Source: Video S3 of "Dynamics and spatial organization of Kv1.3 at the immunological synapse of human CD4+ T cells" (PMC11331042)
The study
The authors put primary human effector CD4+ T cells on a glass-supported lipid bilayer that mimics an antigen presenting cell, and film where the voltage-gated potassium channel Kv1.3 sits and how it moves in the contact (the immunological synapse).

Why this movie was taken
It shows a live cell just starting its contact with the bilayer; a companion movie shows a mature synapse. The cell was electroporated with mRNA for Kv1.3-YFP. The bilayer carries labelled CD58 (ligand of CD2), labelled ICAM1 (ligand of LFA1), and unlabelled CD80 and anti-CD3. TIRF imaging. Panels, left to right: Kv1.3 (green), CD58 (red), ICAM1 (blue), merge of the three, and IRM (interference reflection, grey), which shows the cell-bilayer contact area. Stated interval 1.7 s per frame for 1.7 min, but the file has 43 frames, so its exact time span is unsure; no clock is printed. Scale bar 5 µm.

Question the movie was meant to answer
How are Kv1.3, CD58 and ICAM1 distributed in the contact as a synapse begins to form, and does the position of Kv1.3 relative to the two ligands change over time?

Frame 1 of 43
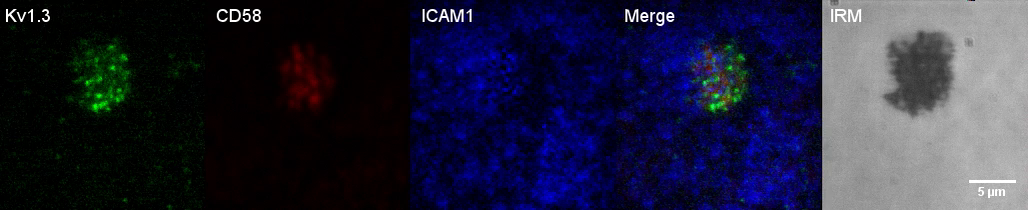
A human effector CD4+ T cell is spreading on a bilayer that stands in for an antigen presenting cell, before any bullseye of receptors has formed. Anti-CD3 engages the T cell receptor complex and CD80 engages CD28. CD2 binds mobile CD58 and LFA1 binds mobile ICAM1, so each labelled ligand accumulates where its receptor holds it. In T cells generally, Kv1.3 lets K+ out and keeps the membrane negative, which sustains Ca2+ entry through CRAC channels; its place in the synapse may therefore matter for signalling. The movie asks whether the channel follows either adhesion system as the contact organises.

The cell already adheres closely over roughly 7 by 9 µm, shown by the dark IRM footprint, whose jagged, pointed margin suggests actin-driven protrusions probing the bilayer. CD2 has begun capturing CD58, which is enriched in patches within the contact, mostly away from its edge. Kv1.3 sits in many separate puncta across the footprint, several of the brightest near the margin and largely beside the CD58 patches rather than on them. These puncta could be membrane clusters or channel-carrying vesicles just beneath the membrane. ICAM1 shows no clear ring, only faint speckling at the contact, so LFA1 has not yet visibly gathered its ligand.

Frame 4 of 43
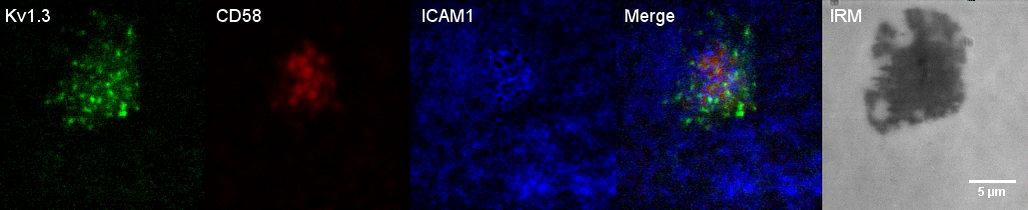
The T cell is spreading fast, probably by actin-driven lamellipodia. Its IRM footprint grows from about 7 by 9 to roughly 11 by 13 µm within three frame intervals, by uneven lobes rather than a smooth front. Deep notches and a pale pocket inside one lobe mark membrane that has not yet settled onto the bilayer.

Kv1.3 spreads into much of the new contact as scattered puncta, though sparsely in the newest lobes. CD58 stays in the older, inner contact: the zone keeps its size, about 5–6 by 7 µm, while the CD58 captured across the contact rises by roughly two thirds, so CD2 is loading more ligand into contact it already holds. The channel therefore now extends well beyond the CD58 zone, as expected if it travels with the advancing membrane and is not held by CD2, although it is still densest per area within that zone.

LFA1 is now binding ICAM1, which forms a clearer mesh in the inner contact, so the first frame's speckling was probably its beginning. The mesh partly interleaves with CD58. In other synapses, the longer LFA1–ICAM1 complex segregates from the shorter CD2–CD58 complex, which could explain the gaps here.

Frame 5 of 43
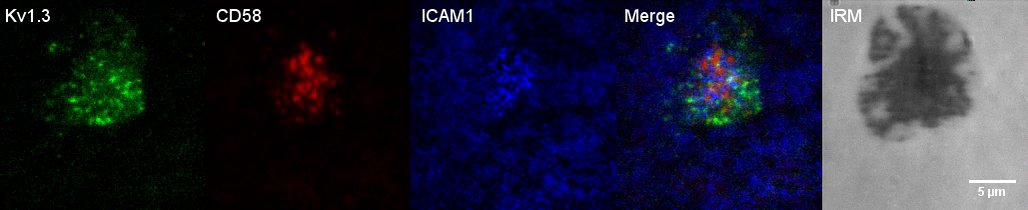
The T cell is still spreading at about the same pace, but patchily. Its footprint reaches roughly 12 by 14 µm; the outlined area grows by some 25 µm² in one interval, about as much as in the interval before, yet much of the gain is rim, where pale pockets and a nearly separate patch show membrane touching down at scattered points before sealing onto the bilayer.

CD2 now holds CD58 in distinct bright microclusters across the inner contact, with LFA1–ICAM1 spots and short segments between them. CD2 probably concentrates CD58 by binding and local clustering, while the longer LFA1–ICAM1 pairs occupy the gaps. The bilayer background also looks finer-grained, so better focus may contribute to this apparent separation.

Kv1.3 now fills more of the contact as a fainter haze with puncta, reaching the side margin and forming a bright row along one edge, outside most CD58 clusters. The haze probably reflects channels spread through the adhering membrane. The channel still overlaps the inner zone, so it is not excluded from it, but its brightest puncta do not track either ligand.

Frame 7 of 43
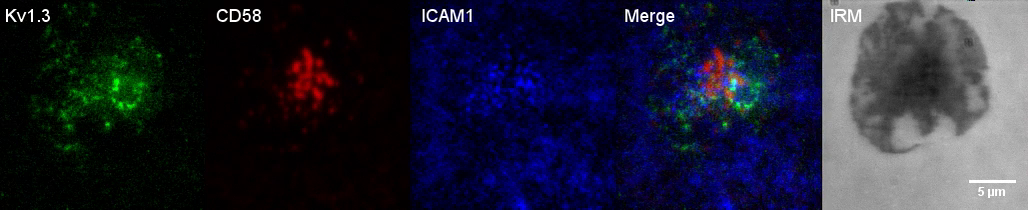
The T cell keeps flattening, its footprint reaching roughly 15 by 16 µm over two frame intervals. Its edge advances ahead of full sealing: thin strips of adhering membrane arc around pale pockets, as expected if lamellipodia touch down at their tips first.

CD2 holds most CD58 in a central cluster whose spots are drawing closer together, while a few faint new spots appear farther out. LFA1–ICAM1 spots now span a wider area around and between them. Actin flow could be gathering CD58 inward, but this remains a guess.

Kv1.3 changes fastest. The bright row at the edge is gone by the next frame, so it was not a stable marginal pool. Puncta then form a partial ring about 3–4 µm across beside the CD58 cluster, while others scatter toward the rim. Channels may have regrouped in the membrane, or vesicles may have entered the TIRF layer. One bright patch overlaps ICAM1, but most of the ring follows neither ligand.

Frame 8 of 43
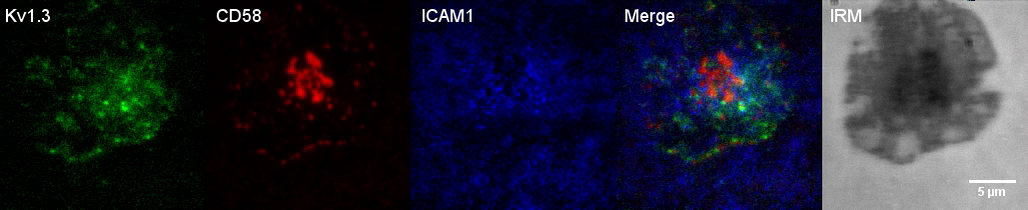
The T cell seals down much of its ragged front and captures CD58 at the new edge. The footprint is now about 17 µm wide and runs out of view at one end. Much of the pale pocket region has darkened as membrane settles, though patches and a side notch remain.

CD2 now holds CD58 in two places: the compact central cluster and many small spots near the rim, including a row along the freshly sealed margin. Only a few dim spots marked that margin one frame earlier, and its CD58 signal rises roughly tenfold within the interval. Such fast brightening more likely happened in place, where CD2 met fresh ligand, than by travel from the centre.

Kv1.3 loses its partial ring, so that was transient too. It returns to a broad haze with puncta plus a line along the same margin, running beside and partly overlapping the CD58 row. Both may simply mark newly adhering membrane, since Kv1.3 still does not follow the central CD58.

LFA1–ICAM1 looks dimmer, perhaps from focus, but dark gaps near the central CD58 still fit segregation.

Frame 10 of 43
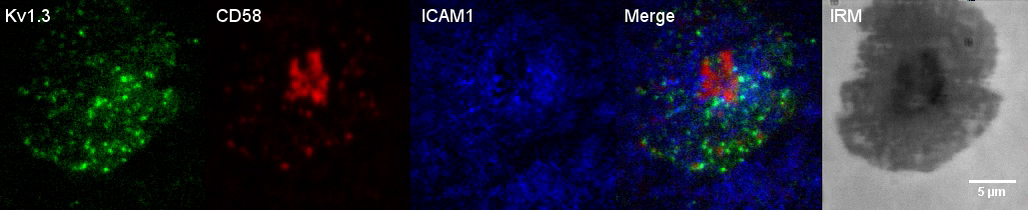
The T cell has nearly stopped widening and is now consolidating its contact, still about 17–18 µm across. Most pale pockets near the leading margin have closed as membrane settled onto the bilayer, although a flank farther back has pulled in slightly, so the edge probably both advances and retracts.

CD2 now holds the central CD58 in one nearly continuous mass, where separate spots stood before. The darkest IRM zone lies over it, as expected if short CD2–CD58 pairs hold the membranes closest, while a small paler spot sits at its border. LFA1–ICAM1 is brighter beside this mass and largely missing within it, which strengthens the case for segregation. The CD58 row at the margin has condensed into fewer, larger spots without losing signal, so the row was short-lived but the captured ligand was not released.

Kv1.3 changes from haze to many bright puncta, most of them between the CD58 mass and the margin. IRM sharpens in the same interval, so focus probably contributes, though clustering or vesicle arrival is also possible. Few puncta lie on the CD58 mass, but it covers only about 6–8% of the contact, so area alone predicts few. Better evidence of separation is that the channel is dimmest over the middle of the mass and brightest at its border.

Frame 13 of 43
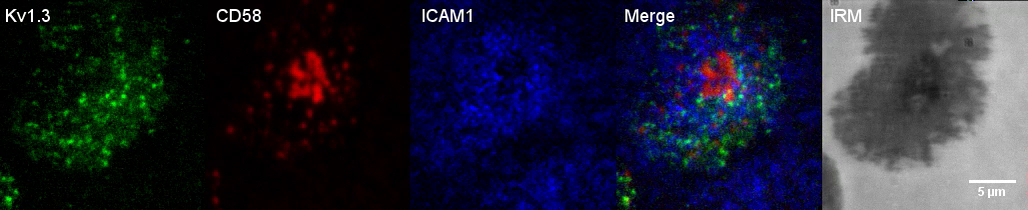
The T cell stops spreading and begins to pull its edge in. The smooth leading margin becomes notched and fringed, one flank opens a bay and then draws back, and the footprint loses about a tenth of its visible area while its greatest width barely changes, near 17 µm. The small pale spot at the border of the CD58 mass, already visible in the previous view, persists in every frame, so it is probably a lasting patch of looser membrane and not a brief lift.

CD2 keeps the central CD58 mass in place. Several outer CD58 microclusters move inward by about a micrometre or more, while one close to the mass stays put. This supports the earlier guess of inward gathering, probably by retrograde actin flow and edge contraction together. LFA1–ICAM1 now forms a broader mesh around most of the CD58-filled gap, a rough precursor of a ring.

Kv1.3's bright puncta fade into haze and only partly return. Most channel signal still lies outside the CD58 mass, overlapping the ICAM1 mesh and extending beyond it, and the channel remains dimmest over the middle of the mass, with some puncta at its border.

A second Kv1.3-bearing cell has made contact nearby.

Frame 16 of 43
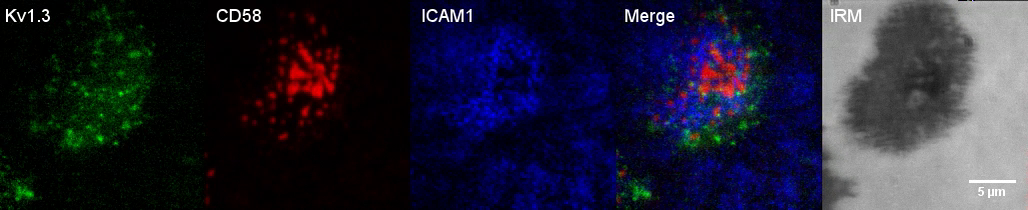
The T cell now contracts its contact and carries its receptors inward with it. The footprint narrows from about 17 to 14 µm, with retraction on both sides, and its margin ends as a fine fringe, probably retraction fibres and short folds left behind.

CD2 gathers CD58 around a central mass that hardly moves. Outlying microclusters shift about 2 µm towards it, and those on the side nearest the margin pack into a dense arc, some drawn into radial streaks. That pattern strengthens the case for retrograde actin flow, although the edge withdraws by a similar distance, so contraction could account for much of it. LFA1–ICAM1 tightens too, into a clearer mesh framing a larger CD58-filled gap.

Kv1.3 retreats with the membrane but does not join the central CD58. Its puncta stay dim, and much of its haze lies outside the ICAM1 mesh on one side, with brief bright patches at the margin. The order there is roughly CD58, ICAM1, then Kv1.3, with considerable overlap.

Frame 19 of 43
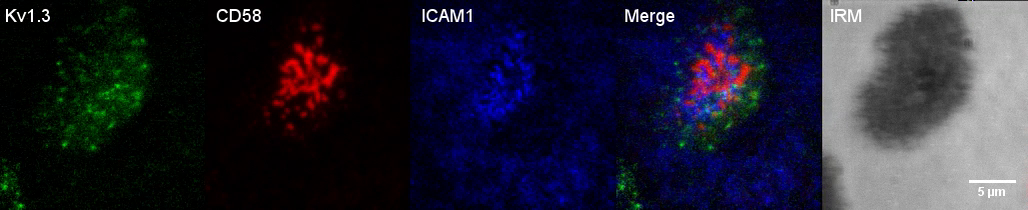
The T cell keeps contracting, but unevenly: one flank withdraws while the opposite margin barely moves, narrowing the footprint from about 14 to 12.5 µm, with much of the change in the last interval.

CD58 microclusters on the retracting flank move in by roughly 2 µm and crowd around the centre. At the same time the CD2–CD58 mass changes from a solid core with an outer arc into coarse, branching, partly radial strands. LFA1–ICAM1 tightens into thicker segments, some now lying between those strands, so the single CD58-filled gap is breaking up. The two adhesion systems are probably still separating locally while actin flow and contraction squeeze them together; the ring precursor has not steadily matured.

Kv1.3 withdraws with the flank and loses its bright marginal patch, leaving haze and small puncta. Much of it still lies beyond ICAM1 on the steadier side, so it has not followed either ligand's compaction. IRM is softer in focus, so the smoother edge and faded central pocket are not firm evidence of sealing.

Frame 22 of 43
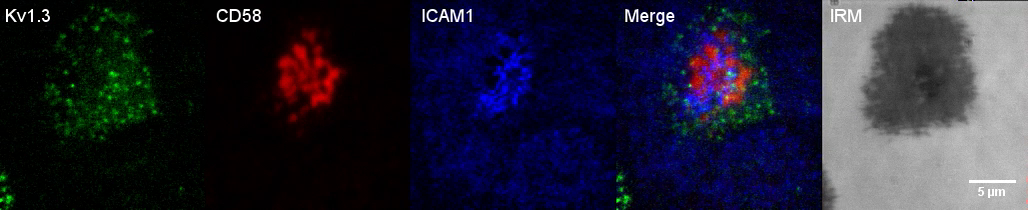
The T cell switches from net contraction to reshaping. The footprint rounds up from an oblique oval, staying about 12 µm wide: the far tip of the retracted flank shortens, the bay above it fills, and one corner of the steadier side pushes out by roughly 2 µm. Protrusion and retraction therefore still run side by side, with fine points around the edge.

Kv1.3 puncta populate the new corner, where neither ligand has visibly gathered, so the channel again appears to travel with the advancing membrane. One bright Kv1.3 patch persists through the interval at the border of the CD58 mass, overlapping ICAM1, the first longer-lived site of that kind.

LFA1–ICAM1 thickens between the CD58 strands, consistent with continued local sorting. CD58 signal falls outside the mass and rises along its outer border, as expected if incoming microclusters dock there, but CD58 is blurred here, so fusion is unproven.

Kv1.3 turns from haze to puncta just as IRM sharpens, as it did in the burst at peak spreading. Focus probably contributes to such changes, although IRM sharpness does not follow Kv1.3 graininess closely enough to explain them all.

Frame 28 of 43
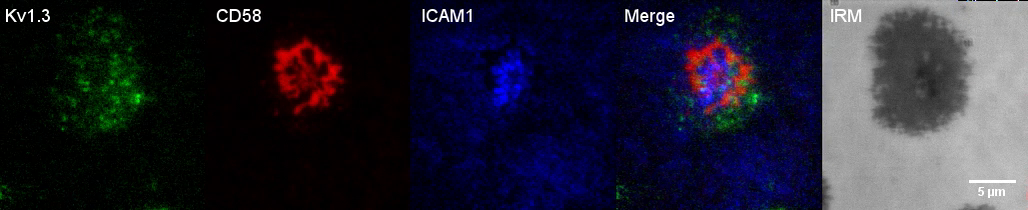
The T cell resolves its contact into nested adhesion zones: CD2–CD58 forms a scalloped ring about 7–8 µm across, and LFA1–ICAM1 condenses inside it. The ring grows out of lobes already present at the border of the CD58 mass. Its rim gains about a sixth in CD58 signal while the interior loses about a quarter, so ligand probably both arrives from outside and leaves the middle. A dimmer CD58 patch with spokes remains at the very centre, and ICAM1 is weaker there, so ICAM1 packs mainly between this patch and the ring. It meanwhile shrinks from about 9 to 6–7 µm long, losing its outer segments. Local sorting of long and short pairs probably coarsened into these zones. CD58 outside ICAM1 is the layout of the CD2 "corolla" known from mature synapses (PMC8218816), so the cell is probably moving toward that pattern.

The contact contracts by roughly 1.5 µm, to about 10.5–11 µm wide, as its flared corners withdraw, and Kv1.3 retreats with them. Slightly over half of the channel still lies outside the ring's outline, including a bright patch at the margin. Its patch at the CD58–ICAM1 border has dispersed. Puncta remain weak although IRM is sharp again, so focus alone does not explain them.

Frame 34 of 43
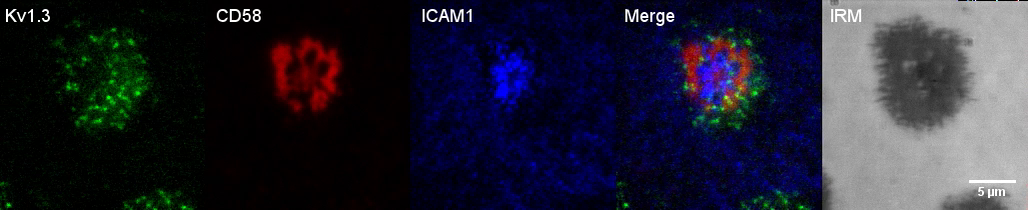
The T cell now holds its nested pattern in place: CD2 keeps CD58 in a scalloped ring still 7–8 µm across, with a dimmer central patch, and LFA1–ICAM1 stays a compact core about 6 µm long. ICAM1's earlier shrinkage has stopped, so sorting has probably neared a temporary balance. The ring's lobes fuse into thicker segments around clearer gaps, although CD58 blur may exaggerate this.

The contact edge remains active. The footprint stays about 10.5–11 µm wide but shortens by roughly 1.5 µm to about 12 µm, and one shoulder flattens late. Small pale spots inside it suggest local membrane lifting, yet the receptor pattern survives. Another Kv1.3-bearing cell lands nearby.

Kv1.3 becomes more punctate within one interval and largely stays so. The puncta favour one flank, spread across the ring and the band beyond it, and about half the channel signal now lies within the ring's outline because the contact is shrinking around it. Bright puncta sit on CD58 about as often as its area predicts, so the channel does not yet copy the ring. The former marginal patch disperses, and another appears only briefly, so Kv1.3 remains mobile and probably not anchored by either adhesion system.

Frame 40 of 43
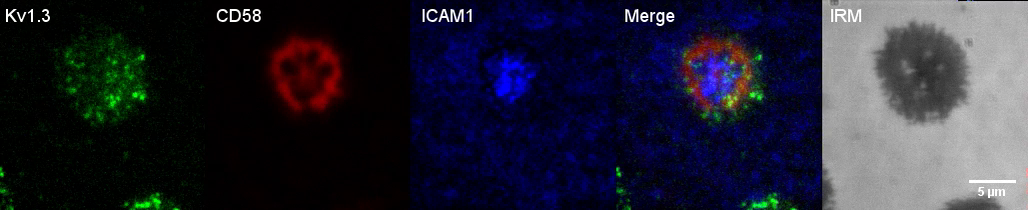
The T cell rounds its contact into a nearly circular disc and keeps its nested synapse. The footprint shortens from about 12 to 10.5 µm, mostly early on, while its fringed margin stays active. CD2–CD58 closes into a more even ring, still about 8 µm across, although blur in the last frame exaggerates its smoothness. LFA1–ICAM1 remains a compact core, and a dark surround under the ring suggests ICAM1 is depleted there, supporting size-based exclusion. Pale IRM spots in the middle enlarge and persist. They lie in CD58-poor gaps but hold no extra ICAM1, so the membrane is probably farther from the bilayer where CD2 pairs are sparse, not where LFA1 pairs are densest.

Shrinkage leaves only about 1 µm of contact outside the ring, and most Kv1.3, roughly 70% of its signal, now lies within the ring's outline. Channel and CD58 also begin to coincide locally: about half of the bright puncta lie on CD58, which covers about a quarter to a third of the contact, and this fine-scale match exceeds chance from frame 37 onward. Crowding can explain the first change; the local match hints at weak association with the CD2 ring. Bright puncta at the margin of one flank do not join it. Kv1.3 also returned to haze and then to puncta, so its earlier punctate state was not lasting.

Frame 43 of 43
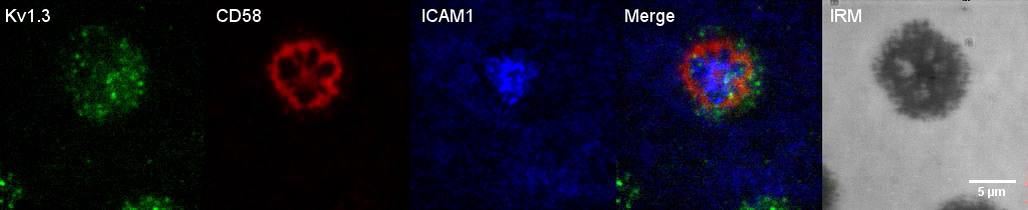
The T cell has nearly stopped resizing its contact, which stays about 10.5 µm across with a still-flickering fringe, and it ends the movie with the nested synapse intact. CD2–CD58 resolves as a lobed ring with spokes running to a small central patch, partly because focus improves. The pale IRM pockets still lie largely in the CD58-free gaps, as expected if the membrane sits farther from the bilayer where short CD2 pairs are missing. The brightest LFA1–ICAM1 lies on dark IRM near the central CD58, so the two adhesion systems are not fully sorted there.

Kv1.3's bright margin puncta and its group on the ring disperse within one interval, then the channel loses about a fifth of its signal and fades to haze and small spots. One neighbouring cell dims as its own footprint shrinks, but another does not, so uniform bleaching or focus loss is not a sufficient explanation. Kv1.3 still favours one flank, and about 70% of it lies within the ring's outline. Its local match with CD58 persists until frame 42 but is back at chance in the last frame. Across the movie its total follows contact area, and its position shifts mainly with the contact, with at most a brief, weak association with the CD2 ring and none with LFA1.

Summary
An effector T cell reads a surface by spreading over it, binding its ligands and then reorganising them with actin and adhesion. At the stated 1.7 s per frame the movie lasts about 71 s, but about 102 s if the 1.7 min total is right; times below use the first.

The footprint grew from about 7 by 9 µm to 17–18 µm across by frame 10 (15 s), advancing in lobes that sealed behind their tips. CD2 gathered CD58 into microclusters and then a central mass, while LFA1–ICAM1 formed a mesh around it. From frame 13 (20 s) the cell contracted, and outer CD58 clusters moved inward and packed against the mass, probably through actin flow and edge withdrawal together. By frame 28 (46 s) the pattern was a CD58 ring with a dimmer central patch and ICAM1 condensed between them. It persisted to frame 43 (71 s) as the contact rounded to about 10.5 µm. Kv1.3 spread and retreated with the contact as haze and changing puncta; its total signal rose about threefold and fell again roughly in step with contact area.

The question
The movie answers in large part. CD58 began as central patches (frame 1), became a central mass framed by ICAM1 (frame 16), and ended as a ring around condensed ICAM1 (frames 28 to 43). Kv1.3 was dispersed from the start. The share of it within the outline of the CD58 assembly fell from over half (frame 1) to about an eighth (frame 10) as the cell spread, then rose to about 70% (frame 40) as the contact shrank around the ring. This largely follows the share of contact that the outline covers, so the change is mainly geometric. Locally, Kv1.3 dipped over the middle of the CD58 mass at frames 10 to 13, matched CD58 no better than chance through most of the movie, coincided with the ring more than chance at frames 37 to 42, and was back at chance in frame 43. It never tracked ICAM1. In the companion movie of a mature synapse, Kv1.3 puncta coincide with the CD58 ring above chance throughout, and the same group describes Kv1.3 in the corolla there (PMC13222920), so the late overlap may be its beginning. One cell, focus changes, dim signal and overexpressed channel limit the answer, and no mature bullseye formed.

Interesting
1. The CD58 ring formed in two overlapping steps: its rim gained signal as outer clusters arrived (frames 13 to 22), and then the interior thinned as ICAM1 condensed there (mostly after frame 22). CD58 outside ICAM1 is the CD2 corolla layout of mature synapses (PMC8218816). I am confident of the order, less of the mechanism, which may be docking of inbound clusters plus coarsening of short and long adhesion pairs. Test with elongated CD58, altered ligand densities or actin inhibitors.

2. The cell overspread, then shrank to roughly 60% of its peak width while the CD58 assembly's centre moved less than 1 µm. A signalling threshold, perhaps Ca2+-driven myosin contraction, could trigger the switch; in mouse T cells on bilayers, depleting myosin IIA removes this contraction (PMC3421155). The contraction is clear; the trigger is a guess. Image Ca2+ alongside IRM, block myosin II or CRAC channels, and block Kv1.3 to see whether it matters.

3. Pale IRM pockets persisted inside the contact, first one at the border of the CD58 mass (frames 10 to 18), later several in CD58-poor gaps of the ring (frames 34 to 43) without extra ICAM1. They may be raised membrane or early secretory clefts. I am moderately sure of the lifting, unsure of its function. Test with multiwavelength interference, a membrane dye and a granule-release reporter.

